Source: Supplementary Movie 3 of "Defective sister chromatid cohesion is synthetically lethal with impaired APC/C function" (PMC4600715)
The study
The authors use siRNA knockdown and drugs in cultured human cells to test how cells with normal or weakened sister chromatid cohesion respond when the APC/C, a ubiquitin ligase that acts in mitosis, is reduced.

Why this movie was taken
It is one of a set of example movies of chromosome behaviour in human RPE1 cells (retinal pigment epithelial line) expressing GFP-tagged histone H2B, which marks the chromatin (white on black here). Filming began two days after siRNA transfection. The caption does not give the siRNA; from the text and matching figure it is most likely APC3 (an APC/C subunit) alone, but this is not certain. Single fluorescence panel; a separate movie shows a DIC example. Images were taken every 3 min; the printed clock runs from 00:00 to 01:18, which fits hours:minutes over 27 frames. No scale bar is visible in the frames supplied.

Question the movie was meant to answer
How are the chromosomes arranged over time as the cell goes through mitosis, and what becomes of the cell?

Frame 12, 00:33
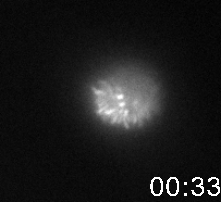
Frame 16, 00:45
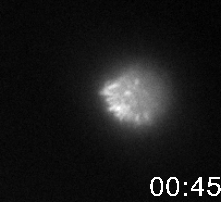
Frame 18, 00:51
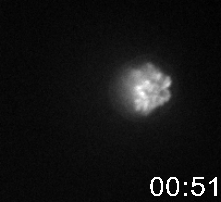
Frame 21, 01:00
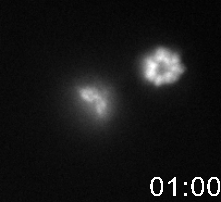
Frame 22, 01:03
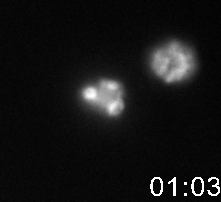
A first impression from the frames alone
Chromosomes gather into one sharp, smaller disc within one interval, just before probable anaphase. Seen: for about 20 minutes the same side stays sharp while the opposite side is a smooth haze. Between 00:45 and 00:48 the haze almost disappears, chromosomes are sharp nearly all round and the area falls, while the centre of the mass hardly moves. By 00:51 the mass is more compact still. Inference: a focus change alone should have blurred the side that was sharp before, so the group probably flattened or became level with the focal plane. The loss of the haze also argues that it was mainly out-of-focus chromatin, not soluble H2B-GFP. The change could be restored congression that satisfied the checkpoint, the start of anaphase contraction seen along the spindle axis, or a late rotation of the spindle. Its closeness to anaphase makes cause and consequence worth separating.

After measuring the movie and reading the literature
Half-blurred chromosome plate sharpens just before vertical division
In one cell, a half-blurred group of chromosomes becomes an evenly sharp, slightly narrower disc within three minutes, most simply because a tilted plate seen nearly end-on becomes level as the cell starts to divide up and down, which fits the rotated spindle the authors already infer.

What is not shown comes first: nothing here measures depth, spindle poles or the checkpoint, and this is one event in one cell. Rotation, and any causal link to anaphase, are inferred.

The optical change is real. In frames 12-16 about half the chromatin signal is smooth haze; in frame 17 it is 22%. The two blurred quadrants sharpen 2.5-3.3 times while the sharp ones hardly change from frame 16, although they had been sharper still a few frames earlier. Whole-frame light falls only 6% and light in sharp regions rises 37%, so most of the haze was likely defocused chromatin. The area fall is 36% at the Otsu threshold but 16% at half peak, so part of it is haze.

The best match to frame 16 is frame 17 enlarged by 10% and blurred progressively from left to right; tilt alone fits less well and even blur much worse. That favours levelling plus a little narrowing over a plain focus change, but a blur gradient does not prove a turn, and the DIC background test for a focus shift is weak. DIC of the same cell shows one in-focus outline at 00:48, overlapping outlines at about 00:51 and two cells at 00:54, one far out of focus.

Is frame 17 already anaphase? Its width is about 0.88 of the side-on plate, against 0.58-0.66 for the first separated frame in the one normal H2B cell. Counting back from cleavage with that cell's timing makes it the last metaphase frame. Against this, arms radiate less in frame 17, as in early anaphase. Three-minute sampling cannot separate the two.

Recongression is not needed, because the earlier mass is a rosette with radial arms, but it is not excluded. Nor does sharpening announce anaphase: Movie 5 has seven drops of this size in 321 sampled frames without division, though only two keep total light constant as a fair comparison requires. No independent movie repeats the sequence.

The paper says APC3-depleted cells like this divided perpendicular to the dish because the spindle had rotated, citing Movies 3 and 4, and prints this disc in Fig. 6a. Rotation in delayed metaphase is also reported in HeLa. What remains is a caution for this one cell: an image filed under scattering may largely be a plate seen end-on, and the last three labels in its figure row run about 30 min ahead of the movie clock.

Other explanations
1. Anaphase contraction already under way at 00:48, seen down the axis, as the main cause: about 22%. For: 10% enlargement improves the fit; mean axes shrink 51, 48, 41, 36 px in frames 17-20 and arms stop radiating; DIC outline slightly smaller at 00:48 (by eye). Against: width is still near the metaphase value. It overlaps the best explanation.
2. True recongression of scattered chromosomes satisfying the checkpoint: about 10%. For: some area loss is not explained by tilt. Against: frames 10-16 form a rosette with radial arms (index 0.62-0.74), unlike the separate dots in Movie 5. No checkpoint or kinetochore marker, so not excluded.
3. Focal-plane shift with a rigid, unturned mass: about 6%. Against: uniform blur fits badly (1.20 vs 0.44); DIC surroundings change about as much at 16-17 as at 14-16 (left correlation 0.57 vs 0.63, 0.60; whole background 0.44 vs 0.54, 0.53). The correlation is low and slightly lower at this step, so a small shift cannot be excluded; a shift together with a fixed tilt is also possible.
4. Missing time or splice: about 2%. Fig. 6a labels this disc 1:03 after the frame-6 image, where the movie clock implies 0:33. The clocks are continuous and the left background matches its neighbours, so a labelling slip is likelier, though unproven.

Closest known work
PMC4600715 (source, opened): same cell; reports rotated spindle and perpendicular division. Not stated: the sharpening or its timing.
PMC3149067 (opened by search words), nearest outside paper: HeLa cells held in metaphase scatter chromosomes and rotate the spindle, seen in fixed cells as malorientation to the substrate; among cells that kept a plate in its cohesion-strengthening experiment, 35% showed mild rocking. Same: rotation in delayed mitosis. Differs: HeLa, longer arrest, no levelling-then-anaphase in the passages read.
PMC4949487 (opened in part): HeLa anaphase tilt of about 5-10 degrees depending on adhesion; much smaller tilt, other cause.
PMC3492190 (opened): cohesion fatigue under proTAME; nothing relevant found for rotation or tilt.
PMC6959978 (abstract only): telophase correction in epidermis; a later stage.
Left as new: only the timing detail in one cell.

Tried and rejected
Uniform defocus (poor fit). Haze as mainly soluble H2B-GFP. Time gap at 16-17 (no sign, a check, weak test). Sharpening as a predictor of division: 7 drops in Movie 5 with no division; 5 of the 7 are accompanied by large light changes and are poor comparisons, 2 are close ones. In the main movie itself the same metric also drops at 20-21 and 21-22, when the mask passes to the other daughter as it comes into focus, so the metric is not specific. One script failed on file numbering and was rerun. Mask light alone cannot date anaphase, since defocused light leaves the mask.

